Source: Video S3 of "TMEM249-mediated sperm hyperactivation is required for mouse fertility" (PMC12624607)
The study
The authors delete Tmem249, a gene whose product was proposed to be an extra component of the sperm calcium channel CatSper, in mice with CRISPR/Cas9. They then compare spermatogenesis, sperm structure, sperm movement and fertility in knockout and wild-type males.

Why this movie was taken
It is one of four movies (Videos S3 to S6) used to compare the flagellar waveform of Tmem249+/+ and Tmem249-/- sperm. Sperm heads are tethered to the glass at the bottom of the dish so that the tail can beat while the head is held. Sperm are kept under capacitating conditions and filmed at 10 min or 90 min. The file does not say which genotype or time this movie shows; from its place in the series it may be wild type at 10 min, but this is unsure. Single greyscale panel, no fluorescent marker described. The paper gives a capture rate of 200 frames per second; playback speed is not stated. No scale bar or clock.

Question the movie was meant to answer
How does the flagellum of a head-tethered sperm bend during its beat, and along which parts of its length?

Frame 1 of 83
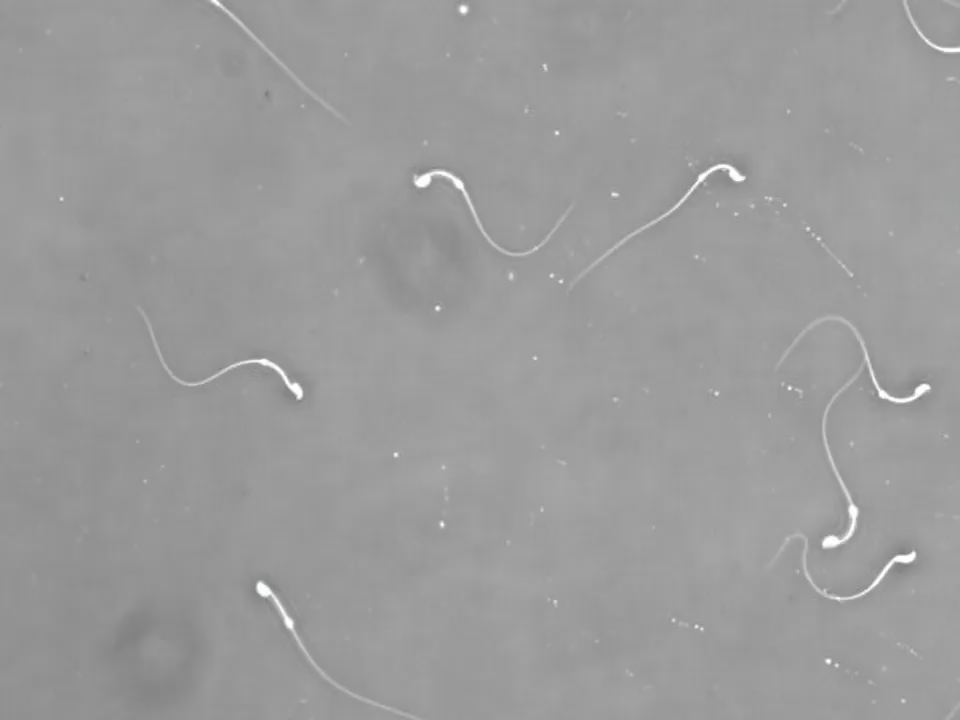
Each mouse sperm is a motor anchored at one end, with a hooked head held to the glass and a free tail made of a mitochondria-rich midpiece, a long principal piece and a thin end piece. Axonemal dyneins slide neighbouring microtubule doublets, and switching which doublets are active turns sliding into bends that normally travel tipward. From other work, CatSper sits in the principal piece. During capacitation, bicarbonate-driven cAMP/PKA signalling and alkalinisation promote Ca²⁺ entry through it, favouring the deep, asymmetric beat of hyperactivation. The experiment asks whether the flagellum still bends normally, and along which parts, without TMEM249; this cell population's genotype and time point are not given.

Several flagella hold opposing bends in series, so curvature spans midpiece and principal piece rather than one hinge. The midpiece is already strongly arched in several cells, while others are straighter there. Most carry a small swelling a short way behind the head, probably a retained cytoplasmic droplet near the midpiece–principal piece junction, which makes a useful landmark; the lowest cell on the right lacks an obvious one. The differing shapes fit unsynchronised beating, but fixed curvature could look the same, so one frame cannot show which cells are active or hyperactivated.

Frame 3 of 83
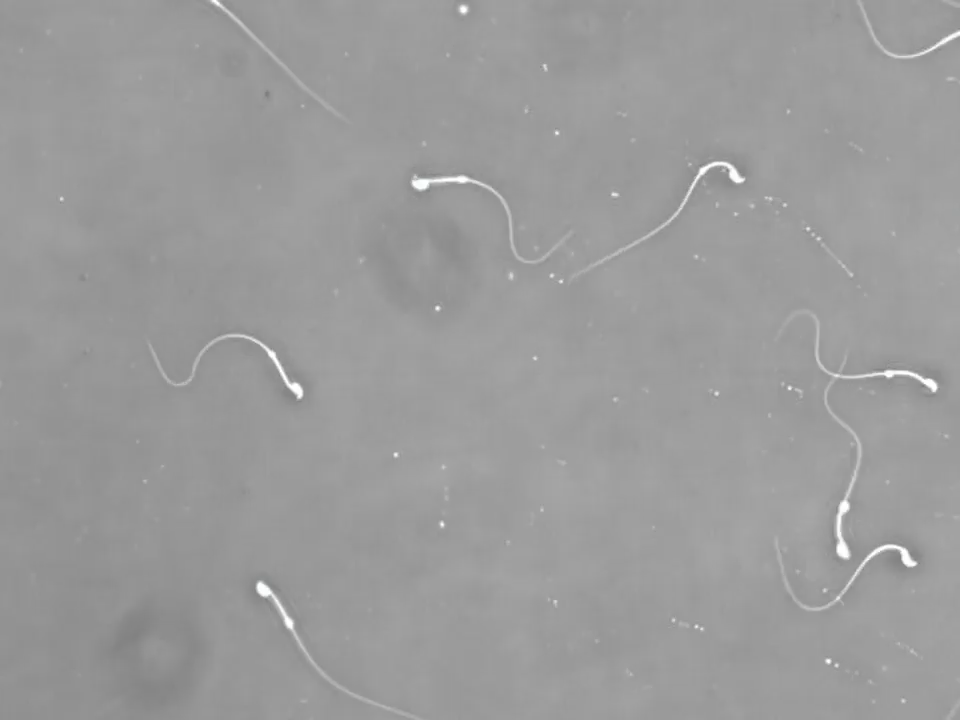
Most of these sperm are actively beating: bends form near the head and travel tipward, so the opposing bends seen earlier were mostly travelling waves, not fixed curvature. In the upper of the two crossing cells, the midpiece has reversed its curvature while its previous bend has moved into the principal piece. Its neighbour does much the same, and the left and central cells straighten their midpieces as the arch passes beyond the droplet. The lowest right cell has formed a new bend behind its head and lost its tip bend. Reversal at the base probably reflects dynein activity switching to opposing doublets while the earlier bend propagates.

Several distal bends tighten, plausibly because the outer dense fibres and fibrous sheath taper, making the tail more flexible. The central-right cell moves little, mainly deepening its proximal bend, while the lower-left and upper-left tails hold still, perhaps quiescent or immotile. Hyperactivation cannot be judged without complete beats.

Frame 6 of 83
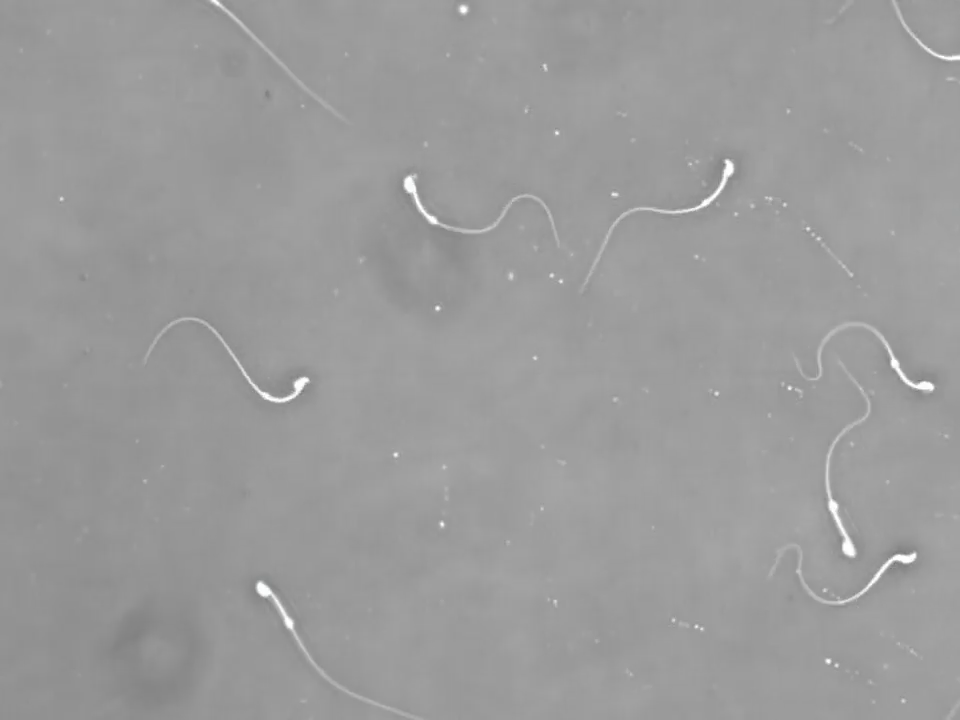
The beating sperm now reverse curvature at the base, showing alternating bends of both directions rather than a one-sided flick. The left and central cells curve their formerly straight midpieces, while the preceding arches move down the principal piece and old tip bends run off the end. The central-right cell, which I described as moving little, was probably near a stroke end: it straightens, then bends its midpiece the opposite way. The left cell likewise swings quickly, then nearly pauses, as if dynein activity were switching sides there.

The lowest right cell reverses fastest and already starts another bend behind its head, so beat rates differ. Several heads pivot, suggesting that the tether resists translation but allows some rotation under flagellar torque.

Such reversals would be very fast for mouse sperm if every captured frame were retained, so the file may skip some. The lower-left and upper-left tails remain still. Two-sided bending alone does not establish genotype or hyperactivation.

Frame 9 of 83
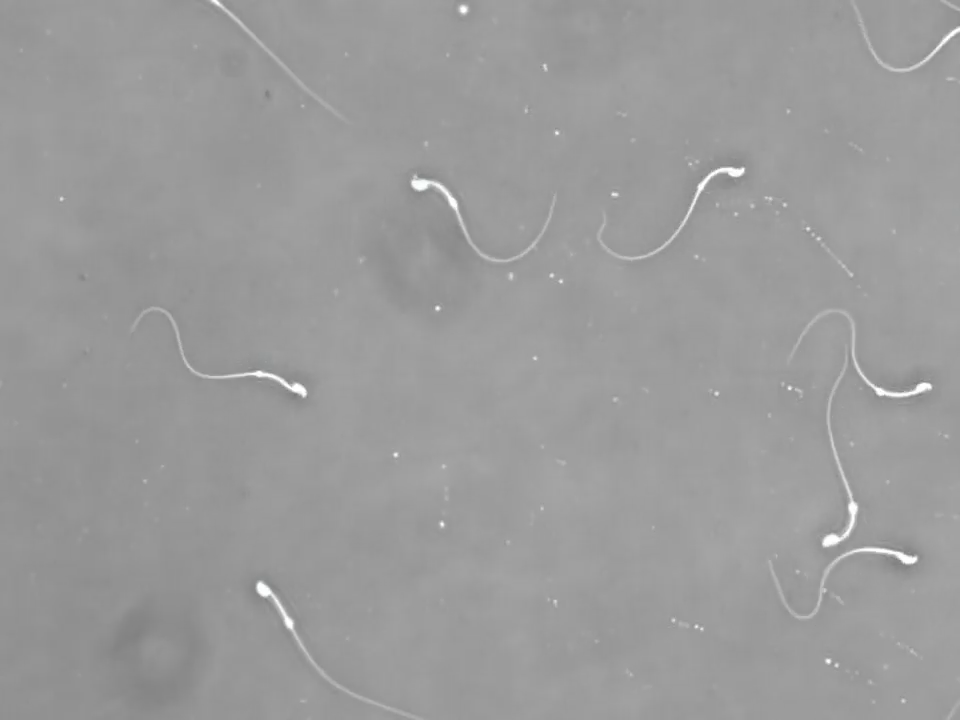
The active flagella are carrying bends along their length while starting opposite ones at the base. In the central and central-right cells, the curved midpiece first straightens, then arches the opposite way, as its old bend passes the droplet and becomes a deep U in the principal piece. The left cell does the same with a shallower new bend, so its earlier near-pause was brief.

The upper crossing cell is at another phase: its midpiece bend keeps its direction and spreads beyond the droplet. Its neighbour instead curls its midpiece and swivels its head. The lowest right cell's new arch has already entered the principal piece.

These bends stay deep distally instead of fading, which suggests dyneins work along the whole tail rather than the midpiece whipping a passive one. In mouse sperm, glycolysis at the fibrous sheath supplies ATP there. The lower-left and upper-left tails keep fixed shapes, making immotility more likely.

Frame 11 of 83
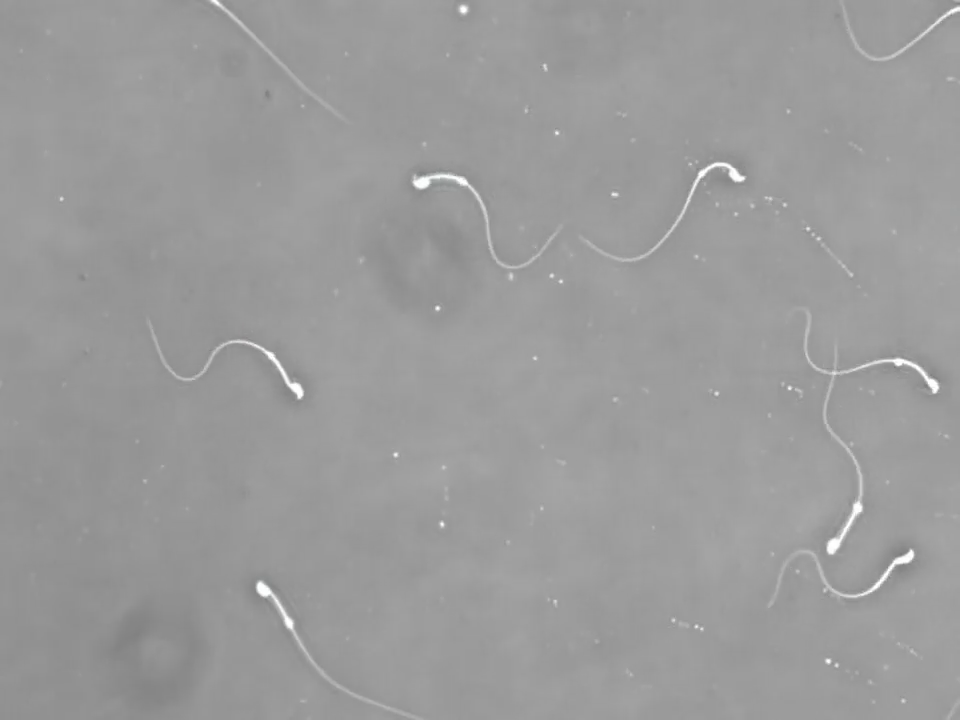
The beating flagella are showing two phases of one cycle: a bend builds in the midpiece, then is released into the principal piece. The lower of the two crossing cells holds its curled midpiece briefly, then straightens it as the bend passes the droplet and the head swivels back. The left and central cells also flatten their midpieces as their arches move past the droplet. The central-right cell is still building: its midpiece arch tightens and its head turns, while the U beyond it barely advances and its tip hook unwinds.

The upper crossing cell and the lowest right cell instead reverse the midpiece quickly, and each briefly carries three alternating bends. Such hold-and-release timing would fit dyneins on one side staying engaged until curvature or doublet stress switches them off, though that mechanism is inferred. The lower-left and upper-left tails remain still.

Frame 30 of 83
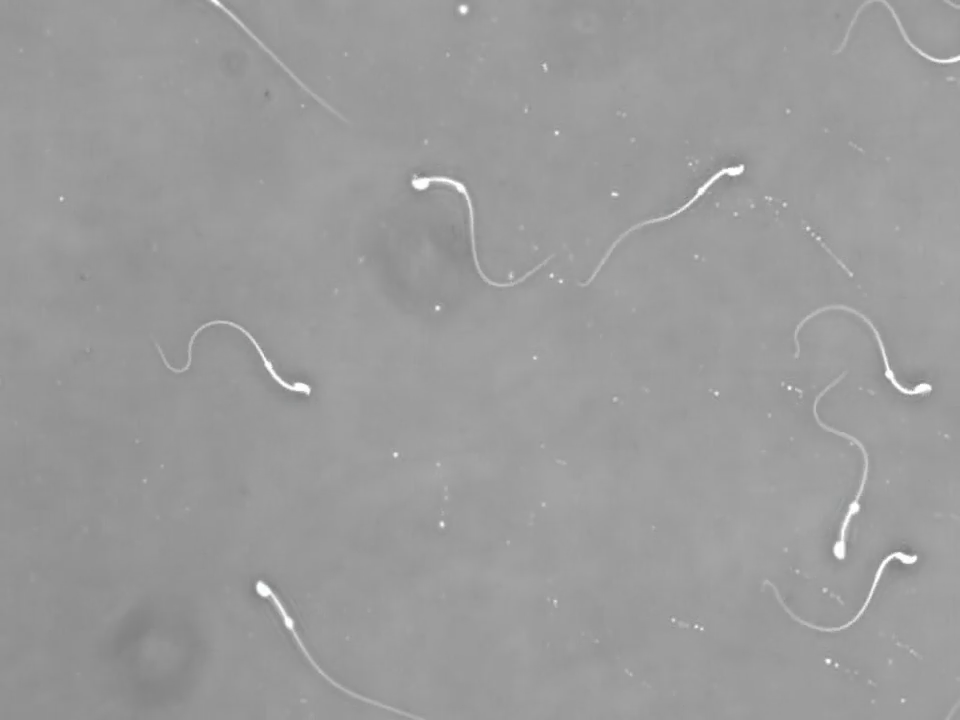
The tethered sperm are sustaining their beat rather than changing it: midpiece curvature keeps alternating and bends keep travelling through the principal piece toward the tip. Since the last note the central, left and lower crossing cells each complete about two beats, the upper crossing cell slightly more, the central-right cell about two and a half and the lowest right cell just over three, as expected if each axoneme sets its own rhythm.

Where all these unsynchronised cells stall together, then jump together, the cause is repeated and skipped frames, not dynein switching. The build-then-release pattern survives that. In the central-right cell one midpiece arch deepens over about six frames (16–21) while its neighbour keeps moving, then collapses within two or three; its next arch (26–27) is much briefer. Such uneven beats would fit dynein switching set by curvature or doublet stress rather than a fixed clock, though that is inferred.

Midpieces still bend to both sides, with no visible shift to the persistent, strongly one-sided bending typical of hyperactivation. That would suit early capacitation or impaired CatSper signalling, so it does not settle the genotype. The lower-left and upper-left tails remain immotile.

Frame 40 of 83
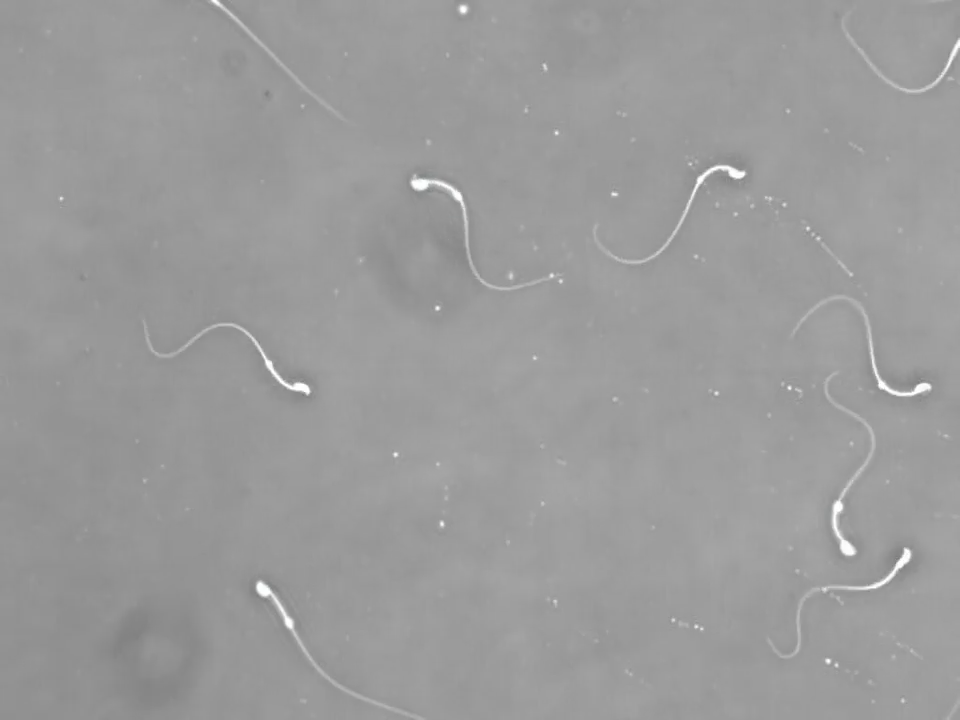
The sperm are holding a stable, two-sided beat, each at its own rate. The central and left flagella pass through the opposite midpiece curvature and return nearly to their starting shapes, about one beat. Over the same span the upper crossing cell completes a beat and starts the next, and the lowest right cell is further into its second. Dropped frames affect all cells alike, so this supports intrinsic differences in rhythm, perhaps from ATP supply, cAMP/PKA state or tether mechanics, although no absolute frequency follows.

Most cells repeat their waveforms closely, but the central-right cell does not: when its midpiece arches the same way again, its formerly almost straight principal piece holds a deep U. Bend propagation in that tail may vary between beats, or part of it may have moved out of the imaging plane.

No cell drifts toward a persistently one-sided bend, so hyperactivation is still not evident. The lower-left and upper-left tails stay fixed.

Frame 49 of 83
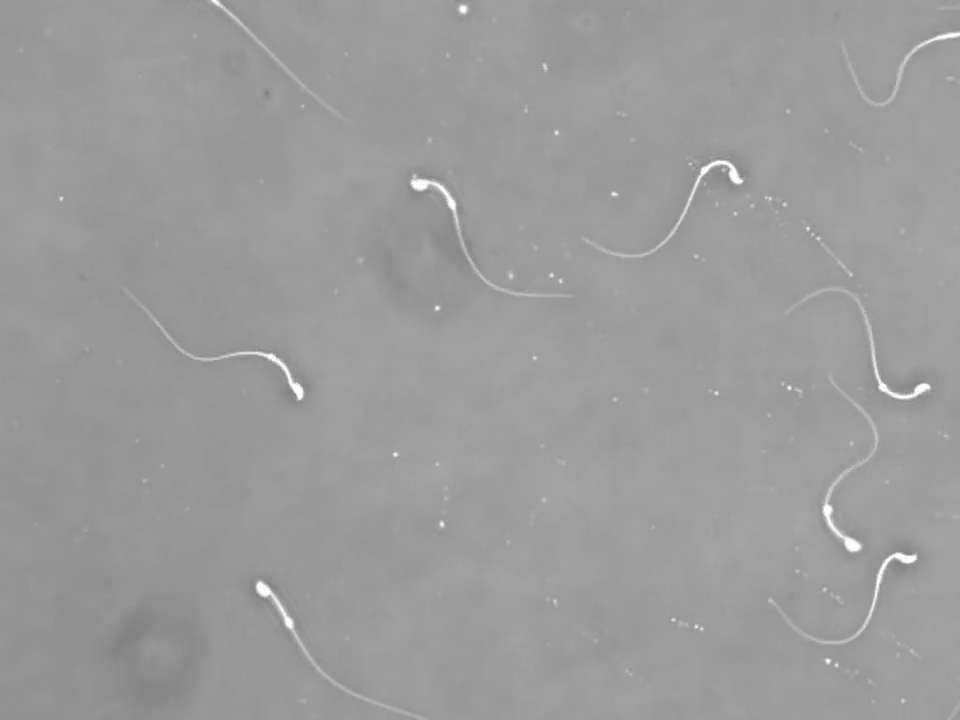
The sperm keep the same alternating beat, but one of them briefly stops. The left flagellum arches its midpiece toward its stronger side, then holds that arch almost still from frame 42 to 46 while its distal tail slowly uncurls and its neighbours keep beating. It then reverses and resumes, completing only about three-quarters of a beat. A pause in one tail alone must be its own; dyneins on one side probably stayed engaged, but nothing here shows whether Ca²⁺, load or contact with the glass held them.

The beat is also unevenly two-sided. In the left, central-right and upper crossing cells the midpiece arches about twice as far one way as the other, and where the hook is visible the deeper arch is concave away from it. From other work, tethered mouse sperm commonly show this anti-hook midpiece bias, and flagellar asymmetry occurs even without capacitation (PMC8159377), so this is not clear hyperactivation. The lower crossing cell bends its midpiece deeply both ways.

Weak reversals still propagate: in the central cell, one tightens into a small hook near the tip, consistent with dynein activity reaching the distal tail. The lowest right cell completes nearly one and a half beats, the others about one. The lower-left and upper-left tails remain immotile.

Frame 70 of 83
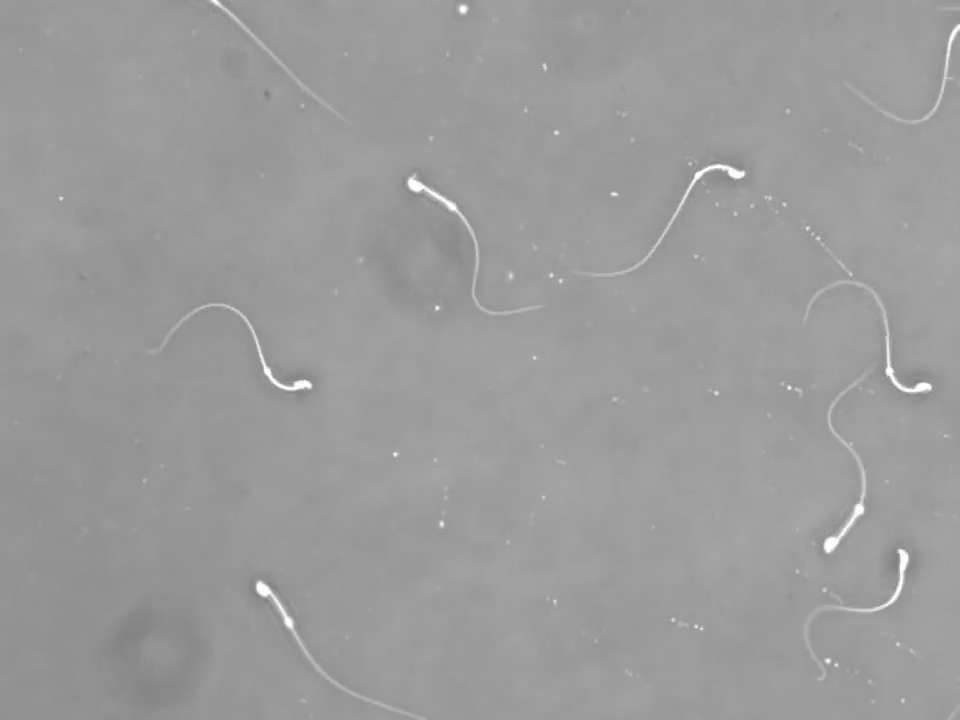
The flagella keep starting opposing bends in the midpiece and passing them past the droplet to the tip, each at its own pace. Over this stretch the central cell completes a little over two beats, the left cell about two and a half, the lower crossing and central-right cells nearly three, the upper crossing cell about three and the lowest right cell nearly four. The left cell, which had paused, is back to its earlier rhythm, so that stop was temporary rather than the start of quiescence.

The central-right cell is the least regular: it lingers in its shallow bend around frames 64–68 before arching again, although the bends already in its principal piece keep moving. Initiation at the base and propagation along the tail can therefore fall out of step, perhaps because dynein switching at the base was delayed.

Straight midpieces are passing phases, since the same midpieces soon arch. From other work, mouse sperm lacking the CatSper subunit zeta are rigid from midpiece to mid principal piece even before capacitation, and after 90 min beat only at the far end (PMC5362262). No active cell here is that rigid, which argues against that kind of defect but does not identify the genotype. The one-sided bias does not deepen, so hyperactivation is still not evident, and the lower-left and upper-left tails remain immotile.

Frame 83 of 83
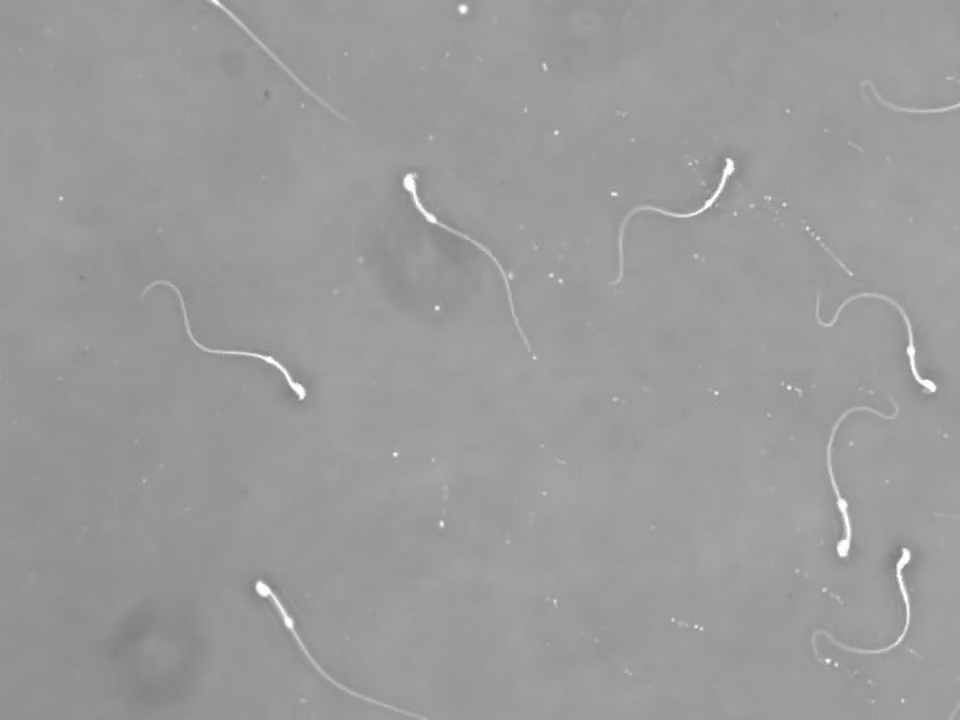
Five of the six fully visible active sperm beat on without a break, but the central cell pauses. After a last deep arch it bends its midpiece to its weaker side and holds nearly still from about frame 72 to 76, with its principal piece gently curved, while every neighbour keeps beating. It then restarts with shallower midpiece swings and a flatter tail, so its beat has weakened by the end. Like the left cell's earlier stop, this belongs to one axoneme; a failed switch to the opposing doublets, falling ATP or contact with the glass could each explain it, and the frames do not separate them.

The lowest right cell completes slightly over two beats, the upper crossing cell nearly two, the left, lower crossing and central-right cells roughly one and a half, and the central cell only slightly more than one. The central-right cell hooks its midpiece tightly twice, with a shallow principal piece the first time and a deep U the second. There, midpiece bending is more reproducible than distal shape, perhaps because the thinner tail rolls out of the imaging plane or responds variably to drag.

No beat turns persistently one-sided, so hyperactivation never becomes evident. From other work, mouse sperm lacking CatSper zeta keep overall motility (PMC5362262), so beating alone cannot settle genotype. The lower-left and upper-left tails never move.

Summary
Each tethered mouse sperm probably drives its tail by alternating dynein activity across the axoneme. The midpiece bends to one side, then the other, and each bend passes the droplet and travels down the principal piece toward the tip. By frames 3–6 the flagella had already reversed curvature at the base, and most cells repeat this to frame 83.

The cells beat at different rates. Over the movie the central and left cells complete about eight to nine beats, the lower crossing cell nine to ten, the central-right and upper crossing cells ten to eleven, and the lowest right cell about fourteen. A few frames are repeated and about as many skipped, so these comparisons hold. Absolute frequency does not follow: if the file kept the full 200 frames per second, the rates would be about 20–34 Hz, well above the 8 Hz basal rate reported for wild-type mouse sperm elsewhere (PMC4298566).

The beat is not unbroken. The left cell pauses at frames 42–46 and resumes fully; the central cell pauses at frames 72–76 and restarts more weakly. Two other sperm never move.

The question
The movie answers the waveform question clearly for these cells, but says nothing certain about TMEM249. The flagellum bends along nearly its whole visible length: the midpiece reverses curvature, and opposing bends travel through the principal piece, often to the tip, without fading. Most midpieces arch about twice as far one way as the other, away from the hook where the hook is visible, while the lower crossing cell is nearly even. Tethered mouse sperm show this bias elsewhere (PMC8159377), so it is not clear hyperactivation.

No active midpiece is rigid. In the companion movies, Video S5 shows wider tail sweeps, and Video S6 shows many nearly still sperm and narrow sweeps. This movie is neither, which would fit an early time point. From other work, sperm without TMEM249 fail to hyperactivate after capacitation (PMC10055175), but early beating could look similar in both genotypes, so the genotype label is still needed.

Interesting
1. Single tails stop while their neighbours beat. The left cell held its deeper midpiece bend; the central cell held its shallower one. Dyneins on one side may have failed to switch off, or load or contact with the glass may have stalled them. The pauses are clear, the cause is not; longer recordings with Ca²⁺ imaging would show whether Ca²⁺ changes first.

2. Some sperm slowly turn on their tethers. The lowest right cell turns by roughly 40°, the upper crossing and central cells by 20–25° the opposite way, each in the direction matching its midpiece bias, while the evenly beating lower crossing cell hardly turns. An asymmetric beat probably produces the torque. The strongly biased central-right cell barely turns, perhaps because its head is held more firmly. Comparing bias and turning rate in many cells would test this.

3. The lowest right cell lacks an obvious droplet and beats fastest. A retained droplet might load the tail or mark less mature sperm. With one cell, this is only a suggestion; beat rate could be compared across many sperm with and without droplets.

4. Two still sperm lie among beating ones. They may be dead, energy-depleted, signalling-defective or held by the glass. A viability dye, followed by a membrane-permeable cAMP analogue, would help distinguish these.

